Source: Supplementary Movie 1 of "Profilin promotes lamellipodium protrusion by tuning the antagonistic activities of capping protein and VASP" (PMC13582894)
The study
The authors use CRISPR/Cas9 to disrupt the actin monomer-binding protein profilin 1 (Pfn1) and other actin regulators in B16-F1 mouse melanoma cells, and examine what this does to actin-based protrusions at the cell edge.

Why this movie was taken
It is part of the first characterisation of the Pfn1 knockout cells, using the formin mDia2, an actin filament assembly factor. Living cells were transiently transfected with EGFP-tagged mDia2, either full length (FL) or a constitutively active variant (ΔDAD). There are four columns, left to right: B16-F1 with FL, B16-F1 with ΔDAD, Pfn1-KO clone #20 with FL, Pfn1-KO clone #20 with ΔDAD. The top row is phase contrast; the bottom row is EGFP fluorescence of the same fields in greyscale, showing where the tagged mDia2 is. Actin itself is not labelled. The printed clock runs from 0 to 300 s over 61 frames (about 5 s apart). Scale bar 20 µm.

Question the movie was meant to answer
Where does each form of mDia2 localise, and how do the cell edge and its protrusions look and behave, with and without Pfn1?

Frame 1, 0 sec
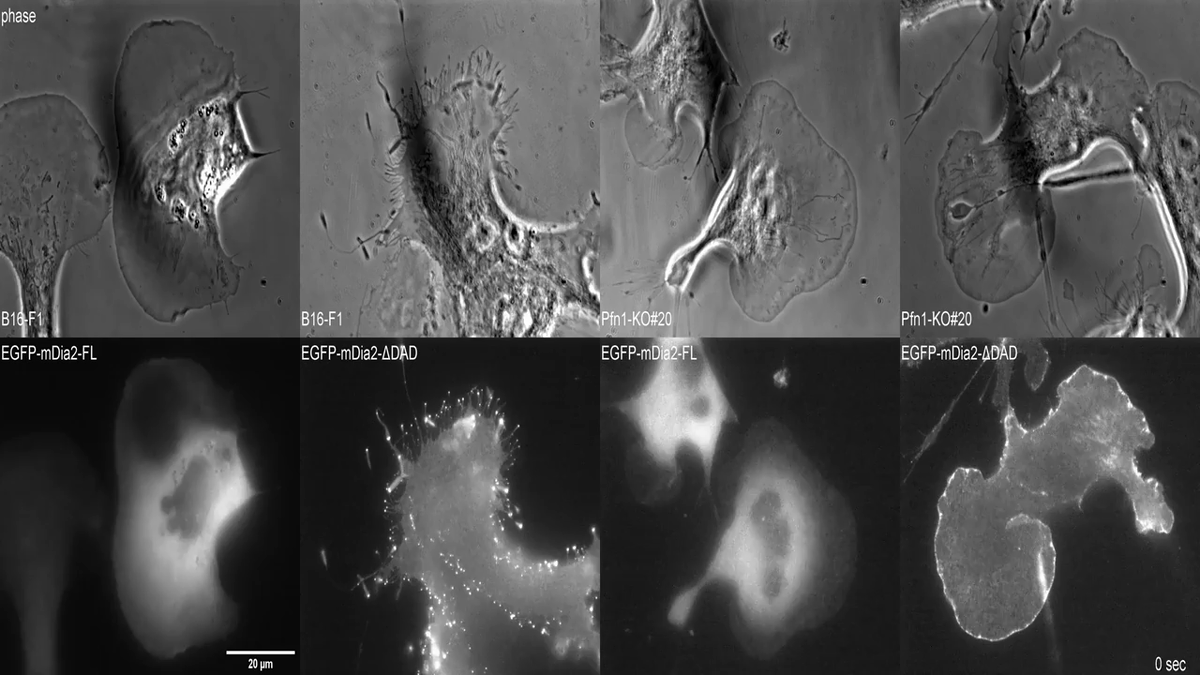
B16-F1 melanoma cells move by pushing their membrane outward with growing actin filaments: branched, Arp2/3-dependent networks drive the flat lamellipodium, and parallel bundles drive finger-like filopodia. From other work, the formin mDia2 nucleates filaments and rides their growing barbed ends through its FH2 domain, while its FH1 domain captures profilin-bound actin and feeds it to that end. Its DAD tail normally folds back to autoinhibit it; ΔDAD lacks this brake. Removing Pfn1 therefore asks whether active mDia2 can still reach the edge, and what it can build there without its usual monomer carrier.

At the start, full-length mDia2 is diffuse in the cytoplasm and weaker in the nucleus in both genotypes, with no enrichment at the edge, as expected if most of it is autoinhibited; its fading toward the lamellipodium probably reflects thinner cytoplasm. In the B16-F1 cell, ΔDAD sits as bright dots at the tips of many filopodia bristling from the edge. In the Pfn1-KO cell, ΔDAD instead traces the rim of broad, mostly smooth lobes as a thin, beaded line, with few filopodia. Active mDia2 thus reaches the membrane without Pfn1, but filopodia are sparse, perhaps because elongation is poorly supplied. One frame cannot show whether these edges are advancing.

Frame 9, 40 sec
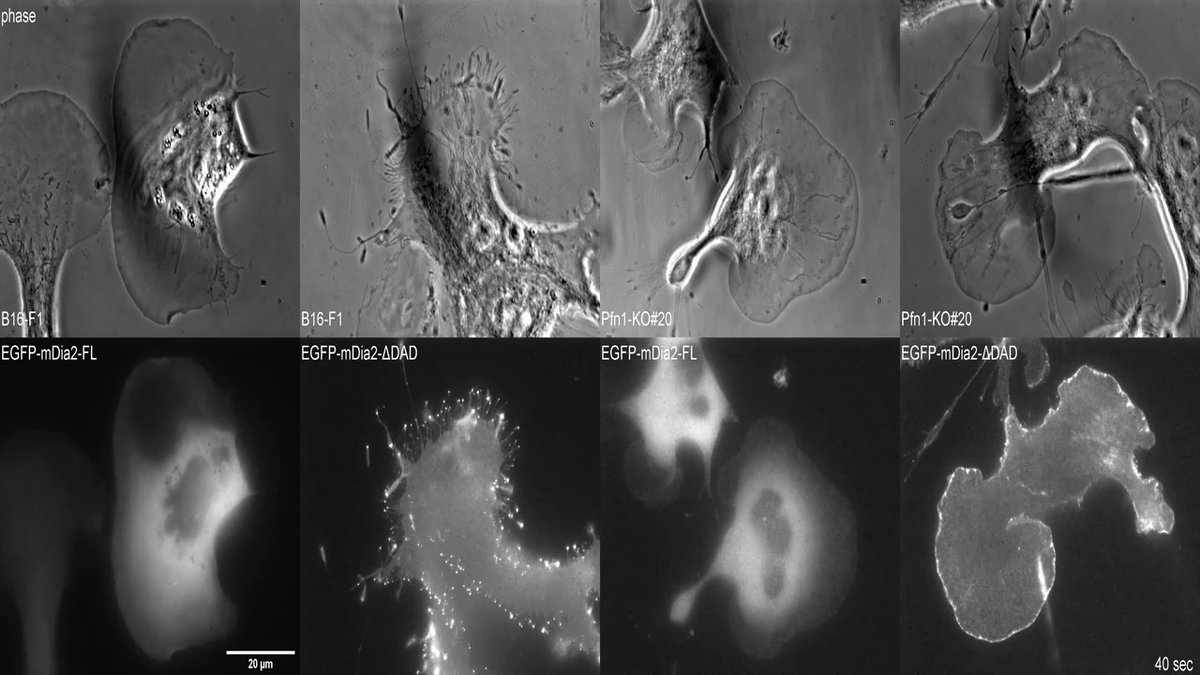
Both full-length cells are already protruding, at different speeds. In B16-F1 the free flank of the lamellipodium moves out by about 0.8 µm, its front much less, and the formin stays diffuse. The advance therefore does not require visible mDia2 enrichment at the edge, and is probably driven by the endogenous branched network. The Pfn1-KO lamellipodium gains about 0.2–0.4 µm, so it looks slower but not stalled.

Active formin is lengthening some B16-F1 filopodia. Most fine ones barely shift, but a thick, club-ended one on the flank opposite the concave edge pushes its tip from about 6 to 8 µm from its root, and the club at the front corner gains about 1.5 µm. Both keep their tip dots, as expected of a formin that stays with growing barbed ends; clubs are typical of active mDia2 in these cells (PMC2229861). The bright patch behind the front filopodia dims and narrows into a streak over a phase-dark rod, so it is probably a bundle settling, although local dispersal of formin is possible. In the Pfn1-KO cell, ΔDAD still lines the rim, the lobes advance by 0.3 µm at most, and no new filopodia emerge.

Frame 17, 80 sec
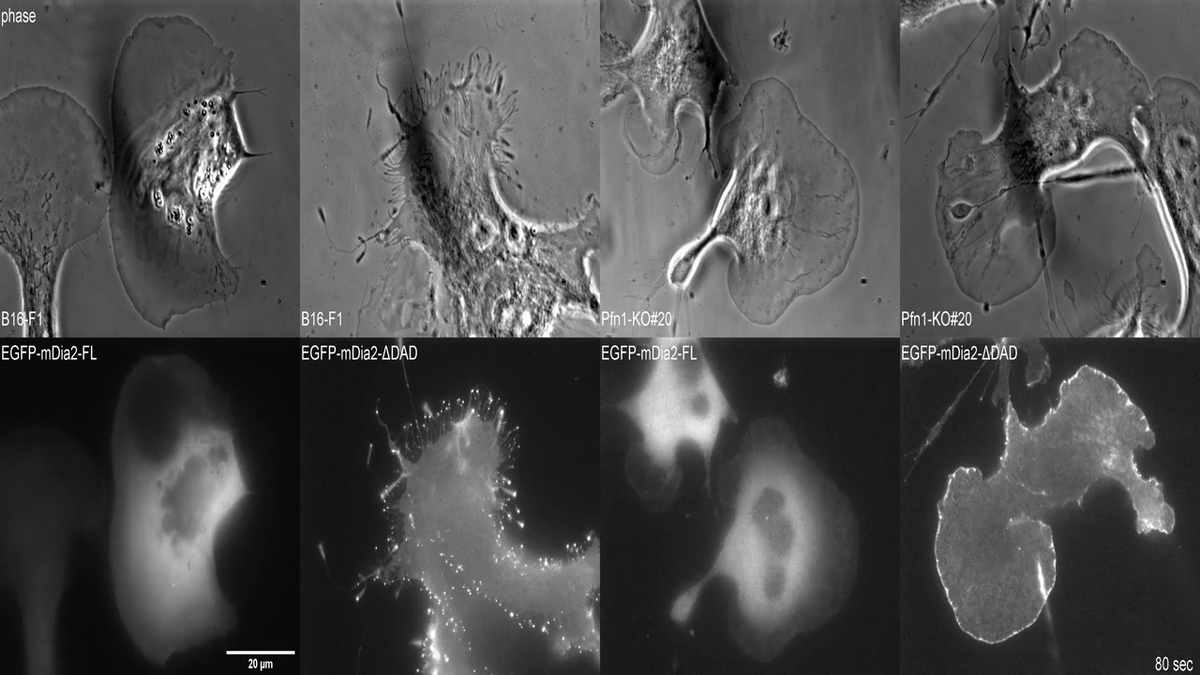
Both lamellipodia keep creeping. The B16-F1 cell with full-length mDia2 gains about another 0.5 µm along its front and free flank with the formin still diffuse, and the Pfn1-KO full-length cell gains 0.2–0.5 µm, reaching 0.8–0.9 µm in its most active sectors since the start. Slow, patchy lamellipodial protrusion therefore continues without profilin 1, though these are single cells.

In the B16-F1 ΔDAD cell, the patch behind the front filopodia does not brighten again; it resolves into a shaft with a bright tip and streaks running back from its base. It is thus probably a bundled filopodium lying over the lobe with formin along its filaments; in other B16-F1 cells, filopodia made by active mDia2 fuse and some move onto the dorsal surface (PMC2229861). The clubs on the opposite flank and at the front corner each lengthen by about another micrometre with their tip dots in place, while most fine filopodia only shift.

In the Pfn1-KO cell, ΔDAD remains along the rim. The free end of the rounder lobe creeps out by about half a micrometre without clear filopodia, while at the inner end of the cleft the line breaks into dots and tiny spikes.

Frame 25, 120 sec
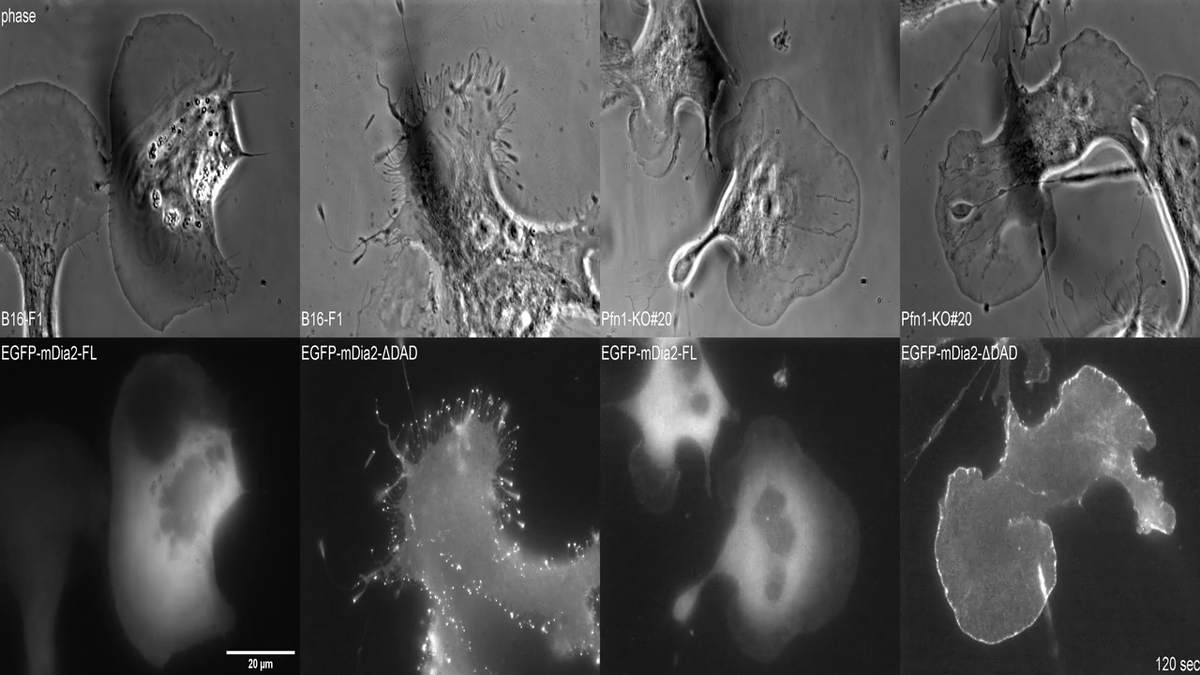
Protrusion in the B16-F1 full-length cell is not slowing. Its flank moves out by another 0.7 µm and its front, nearly still at the start, now advances by about 1 µm as the dark, thickened rim there flattens; the change probably reflects a ruffling margin settling into steady protrusion. No formin gathers at this front. The Pfn1-KO full-length cell adds up to 0.4 µm, mostly at one end, and little elsewhere.

In the B16-F1 ΔDAD cell, the clubs are moving in three dimensions. The distal parts of the opposite-flank and front-corner clubs blur while their stalks stay sharp, so they are probably lifting off the substrate; in other B16-F1 cells, filopodia driven by active mDia2 are often long, flexible and unattached (PMC2229861). On the concave flank another club slides outward by about a micrometre with its tip dot. The shaft and streaks behind the front persist, making a brief membrane ruffle a less likely source. In the Pfn1-KO ΔDAD cell, the beaded outer rim persists without clear filopodia, while the line in the cleft thins toward separate dots. The beads may be formin clusters that engage filaments but elongate them poorly, which needs an actin label to test.

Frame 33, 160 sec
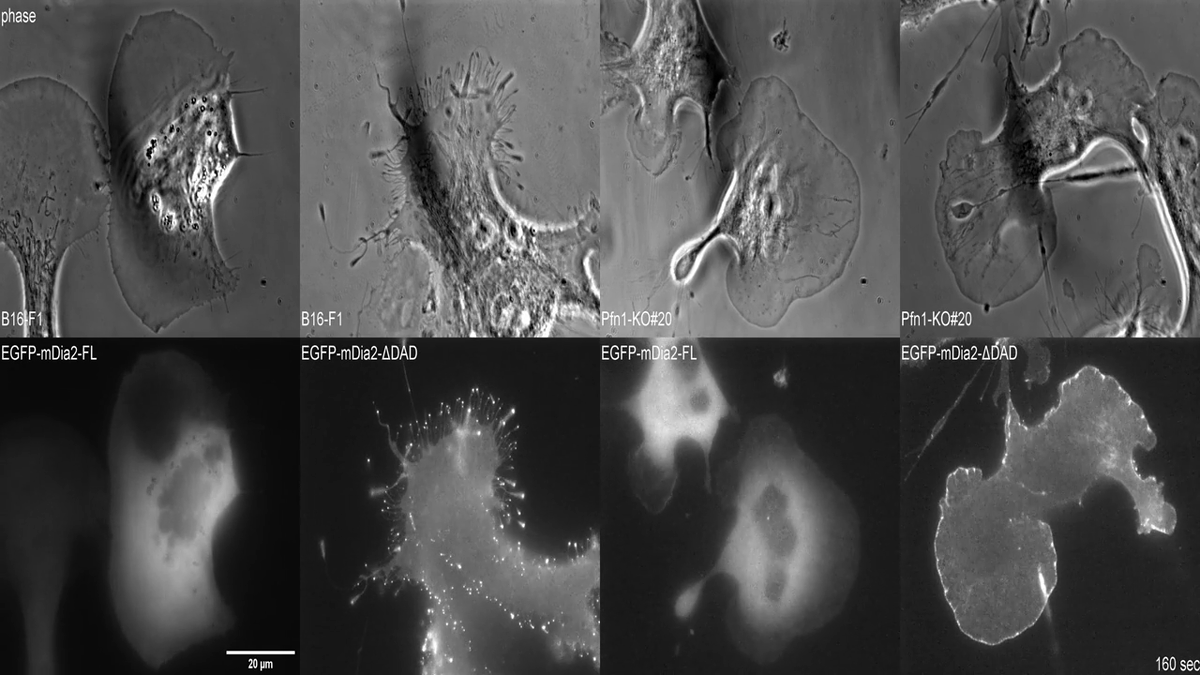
The active formin keeps its hold on the outer membrane in both genotypes. In the Pfn1-KO ΔDAD cell, the outer rim stays lined and moves by well under a micrometre. At the corner of the rounder lobe, several beads sit on small blunt points that persist without lengthening into filopodia. This fits formin clusters producing only short protrusions when profilin-actin delivery is lost, although bending of the membrane between adhesions could give the same scalloped outline. The line at the inner end of the cleft is now reduced to a few dots, so retention is not equal everywhere; formin may be leaving there, or the membrane may be flattening.

In the B16-F1 ΔDAD cell, the front-corner club comes back into focus swung outward, and from about 150 s a second arm with a bright tip lies over the lobe behind the front, so bundles there are probably swinging across the dorsal surface. The B16-F1 full-length lamellipodium advances steadily, by 0.4–0.9 µm, with diffuse formin, and the Pfn1-KO cell by up to 0.5 µm. A brighter Pfn1-KO neighbour shows a line of full-length mDia2 along the dark, ruffled rim of a small lobe; the fold may be thicker, or high expression may leave some formin uninhibited.

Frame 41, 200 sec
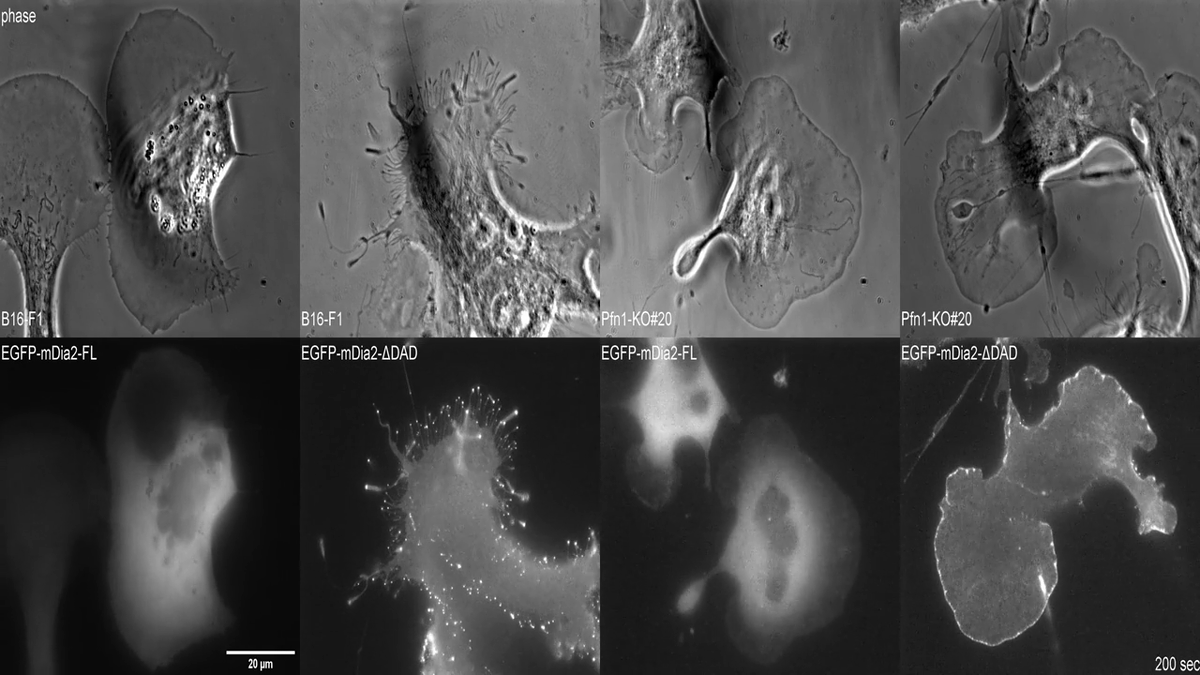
Filopodia in the B16-F1 ΔDAD cell are both rearranging and lengthening. On the flank beside the concave edge, two neighbouring shafts tilt and draw together, the tip of one meeting the shaft of the other, and the formin at the outer end briefly spreads into a small fan. This is probably sideways sweeping and merging, with the fan reflecting an end tilting out of focus. On the opposite flank the club returns to focus lying flat, with its tip about 12 µm from its root, roughly 3 µm farther than when it was last sharp at 80 s; its bright distal segment stays short while the thin stalk behind it lengthens. In other B16-F1 cells, such clubs move forward at constant length, suggesting treadmilling (PMC2229861).

In the Pfn1-KO ΔDAD cell, the beaded outer rim moves by 0.3 µm at most and no clear filopodia emerge, while the remaining dots in the cleft fade further, so the loss is local. The B16-F1 full-length lamellipodium gains another 0.4–0.7 µm and closes on its neighbour; the Pfn1-KO one gains up to 0.4 µm. Full-length mDia2 remains mostly diffuse, but the brighter Pfn1-KO neighbour keeps a faint line along the ruffling rim of its small lobe.

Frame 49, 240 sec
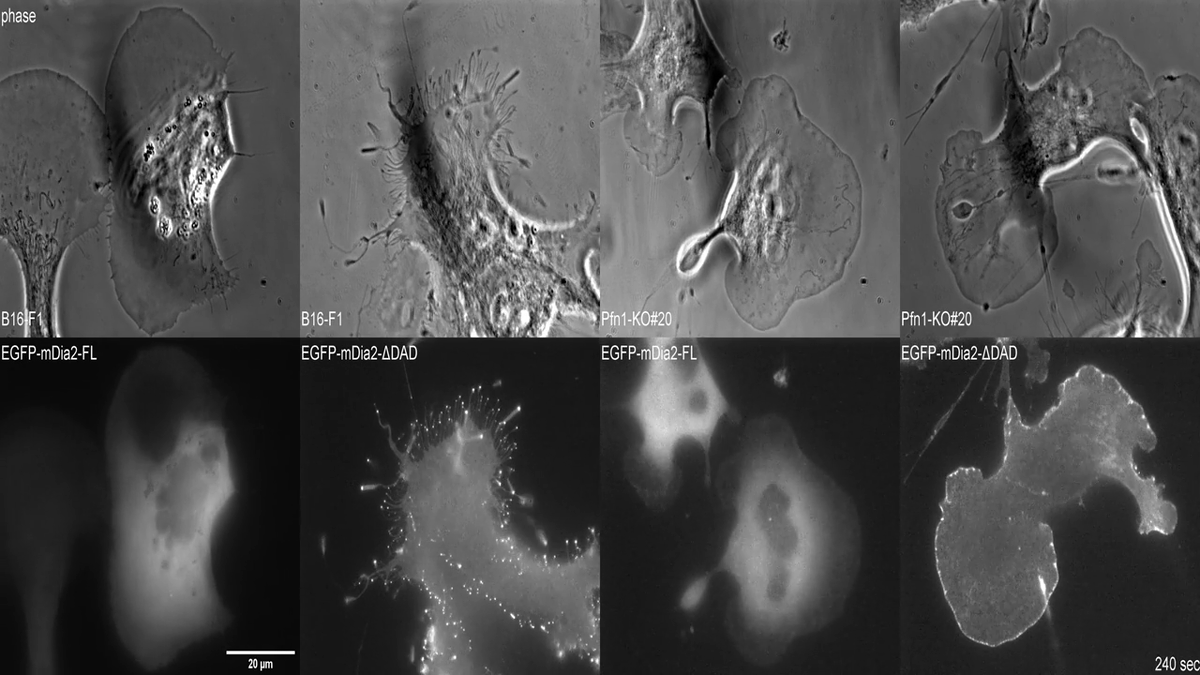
Some B16-F1 ΔDAD filopodia keep growing while others swing. The club on the opposite flank pushes its tip about another 1.2 µm along the substrate, nearly 2 µm per minute, and the front-corner club also gains over a micrometre, its shaft almost as bright as its tip. Because both lie flat and in focus, filament elongation at the tips is the likeliest cause. On the concave flank, a club that had pointed out of plane blurs at 220 s and by 240 s appears as a blurred streak several micrometres farther out. That jump is probably a filopodium swinging, because it is fast and out of focus; new assembly is less likely.

In the Pfn1-KO ΔDAD cell, the beaded rim moves by 0.3 µm at most with no clear filopodia. A thick strand bridging its concave side has drawn back to a short remnant on one side, leaving a thin thread, probably by retraction of its contents. The B16-F1 full-length lamellipodium advances by up to 1 µm and now meets its neighbour along a longer seam. The Pfn1-KO full-length cell gains 0.2–0.4 µm at the front while its tail shortens by one to two micrometres, so it is still moving slowly. Full-length mDia2 stays mostly diffuse.

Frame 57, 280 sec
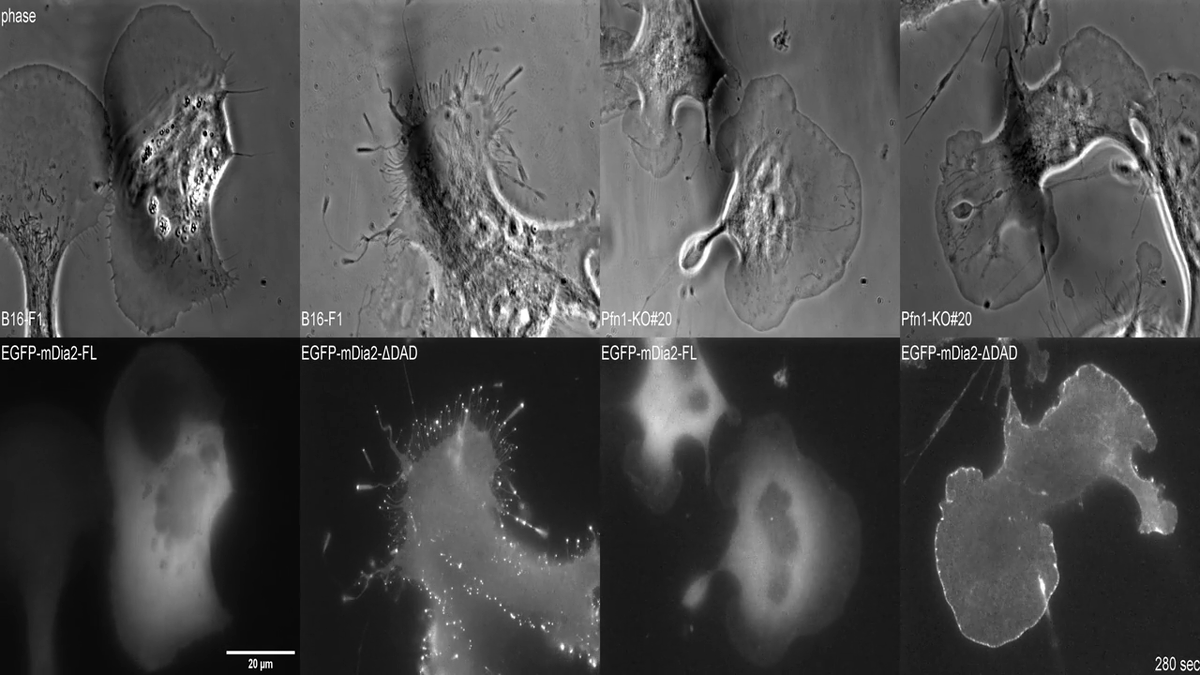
In the B16-F1 ΔDAD cell, the loose filopodium on the concave flank swings back toward the focal plane. Its blurred outer end sharpens by 255–260 s, then spreads into a fan again, while a thin stalk can be followed back to the cell. This supports a swinging filopodium over new assembly, since the whole structure moves within seconds. At about 270 s a second, blurred filopodium comes down onto its shaft, and by 280 s the shaft carries several formin dots. Most of those dots are therefore probably tips of filopodia that now lie against it or have joined it, rather than clusters formed along one bundle. The outer end is still free and moving out of focus. Meanwhile the opposite-flank club and the front-corner club each lengthen by another 1–1.5 µm and keep their bright tips.

The Pfn1-KO ΔDAD cell keeps its beaded rim with up to 0.3 µm of advance and no clear filopodia, so active formin remains at the membrane without comparable output. Its retracting strand rounds up beside the neighbouring cell, with a thin thread still spanning the gap. Full-length mDia2 is unchanged; the B16-F1 lamellipodium advances by another 0.6–0.9 µm on its free sides, the Pfn1-KO one by 0.2 µm or less, except for 0.3 µm in one sector.

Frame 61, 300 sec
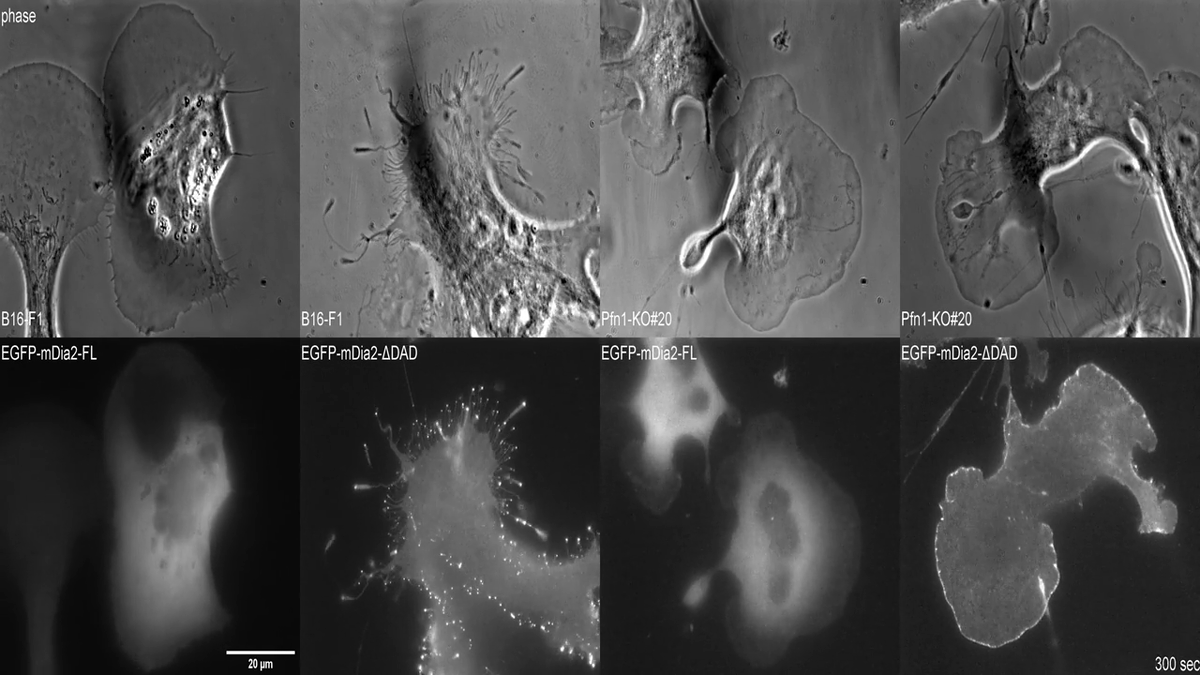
The last 20 seconds continue the same behaviour. In the B16-F1 ΔDAD cell, the swinging filopodium on the concave flank keeps its row of formin dots and tilts slightly toward the cell edge, with its outer end still a blurred fan. The opposite-flank club reaches about 15 µm from its root and the front-corner club about 8 µm from its base dot, each slightly longer than at 280 s. Many fine front filopodia instead hold their tips nearly still while the lobe margin behind them has drawn back by roughly 2 µm over the movie. Formin retained at a tip therefore accompanies growth in some filopodia and not in others.

In the Pfn1-KO ΔDAD cell, the beaded rim persists to the end without clear filopodia, but the outline is not fixed: over five minutes the free end of the rounder lobe has advanced by nearly 2 µm, one side hardly moved, and part of the other lobe drew back by about 1 µm. Active mDia2 has therefore stayed at the membrane without Pfn1 and lined a slow, smooth protrusion. Impaired filament elongation is a likely reason for the missing filopodia, although without labelled actin, altered nucleation or bundling remains possible. Full-length mDia2 is still mostly diffuse in both genotypes, consistent with autoinhibition.

